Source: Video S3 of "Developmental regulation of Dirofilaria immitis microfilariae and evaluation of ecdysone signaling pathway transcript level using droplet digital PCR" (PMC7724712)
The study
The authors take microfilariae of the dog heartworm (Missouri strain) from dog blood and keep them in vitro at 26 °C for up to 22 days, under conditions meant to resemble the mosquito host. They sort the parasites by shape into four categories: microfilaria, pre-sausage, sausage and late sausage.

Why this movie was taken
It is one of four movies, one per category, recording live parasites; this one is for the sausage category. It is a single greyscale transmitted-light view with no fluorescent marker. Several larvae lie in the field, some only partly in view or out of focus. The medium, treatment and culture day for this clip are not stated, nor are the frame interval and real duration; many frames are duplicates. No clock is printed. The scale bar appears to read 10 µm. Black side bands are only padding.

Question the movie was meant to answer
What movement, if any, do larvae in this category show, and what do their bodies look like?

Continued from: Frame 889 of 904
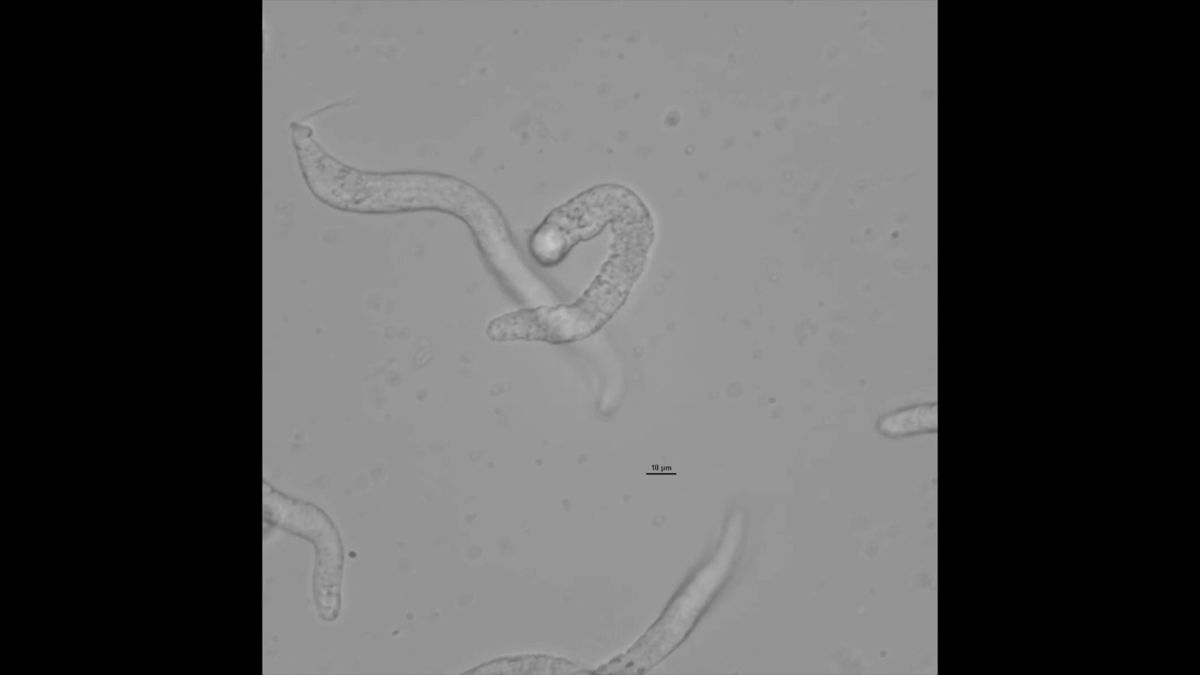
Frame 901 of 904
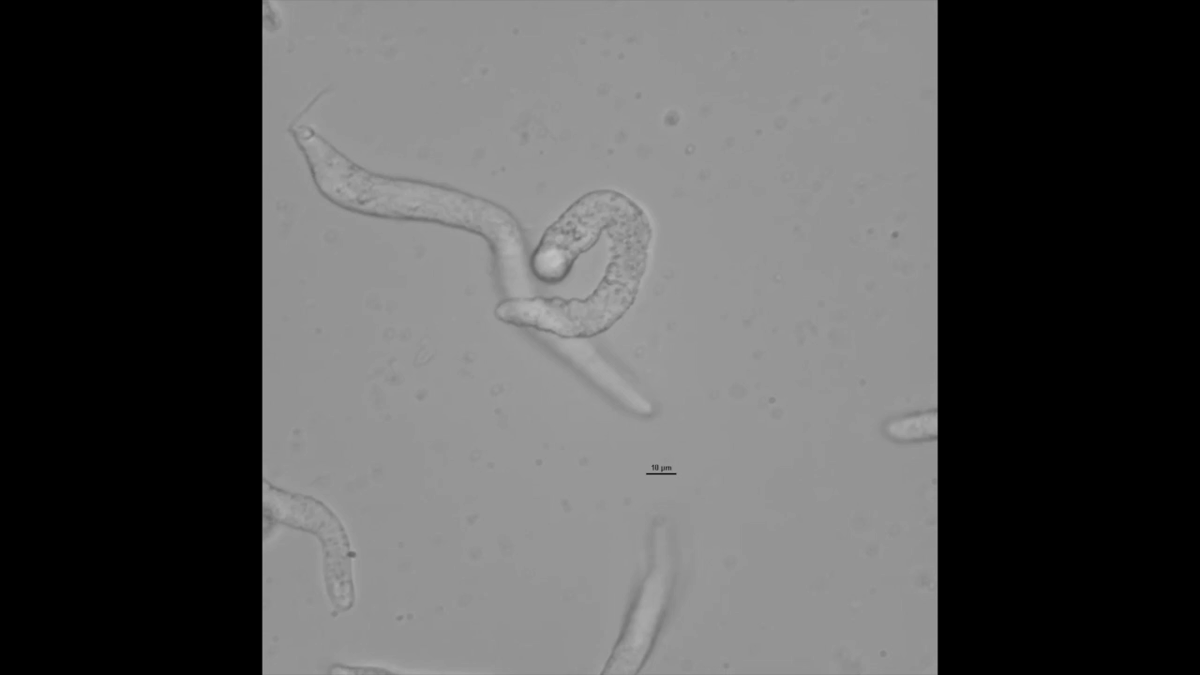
The central sausage larva tightens its hook once more, so it can still contract at the end of the clip. Its ends close from about 35 to 25 µm, mostly in the last step, and both move inward by 6–7 µm. That convergence favours shortening of inner-side muscle. Just before this the neighbour's trunk lies close beside the bright end, so touch could have triggered the response, although earlier closeness often drew none.

The neighbour unhooks its front early and straightens it, then sharpens its midbody bend. Its tip reaches about 15 µm farther while its tail stays within roughly 2 µm, so unbending again explains the reach without crawling. The filament pivots while its base stays at the tail, further supporting attachment.

A lower larva hooks its blurred tip, then swings it, finishing about 26 µm away. Across this clip, sausage larvae keep vigorous but intermittent bending; any travel is slow and uneven rather than sustained.

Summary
First-stage heartworm larvae bend when longitudinal muscle shortens on one side, against internal pressure and a flexible cuticle. Here that machinery keeps working while the body is shorter and thicker than that of blood microfilariae, which average about 302 by 6 µm (PMC3598535). No clock is shown, so times are frame numbers.

Several larvae were flexing by frame 7. The far-side larva folded and straightened repeatedly, often through depth, until most of it had left the view by frame 275. The central sausage larva kept a hook throughout. It contracted near frames 49 and 83, stayed almost still until about 487, then contracted again near 491, 641, 667, 739, 857 and 901.

The neighbour bent separate parts of its trunk independently and lay across the central larva for much of the clip from frame 389 onward. Roughly half of it was hidden at frame 1, yet nearly all lies in view at frame 901, with its front tip about 50 µm farther on. It therefore shifted its position slowly, although each swing was mostly flexing in place. A suspended particle drifted only about 8 µm the same way, so drift alone is unlikely to explain it.

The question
The movie answers this partly. Movement is clear: larvae bend, fold, hook and straighten vigorously but intermittently (frames 1, 97, 641 and 901). The neighbour also shows net displacement (frames 1, 389, 641 and 901), but no steady propulsive wave was seen, and a push from outside the view is possible.

Bodies are thick and granular, with a blunt or tapered front. The two best-seen larvae are about 12–13 µm wide, with lengths near 110 µm visible (central) and 165 µm (neighbour). The neighbour's tail carries a thin filament (frame 901). In the companion movies a single pre-sausage larva flexes strongly, while a single late-sausage larva barely moves beyond its tail tip, so these larvae are far more active than that late-sausage one. Actual rate, and whether every larva is truly a sausage, cannot be judged.

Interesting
1. The central larva keeps its hook and nearly its place while the neighbour moves tens of micrometres. Its crinkled, more granular body could mean a later developmental state, stiffness or declining health; the near-motionless late-sausage larva fits the first but does not prove it. The contrast is clear, but the cause is a guess from one animal. Tracking many larvae for movement, then staining for viability and staging them individually, would separate these.

2. The central larva sometimes tightens when the neighbour is close (frames 491, 641 and 901), but often does not, and its contraction near frame 49 began across a clear gap. Some of its shifts, near frames 585 and 757, look like pushes by the neighbour. Touch sensitivity is possible, with low confidence because depth hides true contact. Calibrated probe touches, compared with sham approaches and spontaneous contractions, would test it.

3. The neighbour's tail bears a filament about 25 µm long beside a rounded, bright stub (frame 901). I am fairly confident the filament is attached, and the pre-sausage larva in the companion movie carries a similar thread at one tapered end. It is probably a tail spike kept from the microfilaria, though it could be loosened cuticle, and the stub might be an anal plug. Electron microscopy, or cuticle labelling followed through the moult, would identify them.

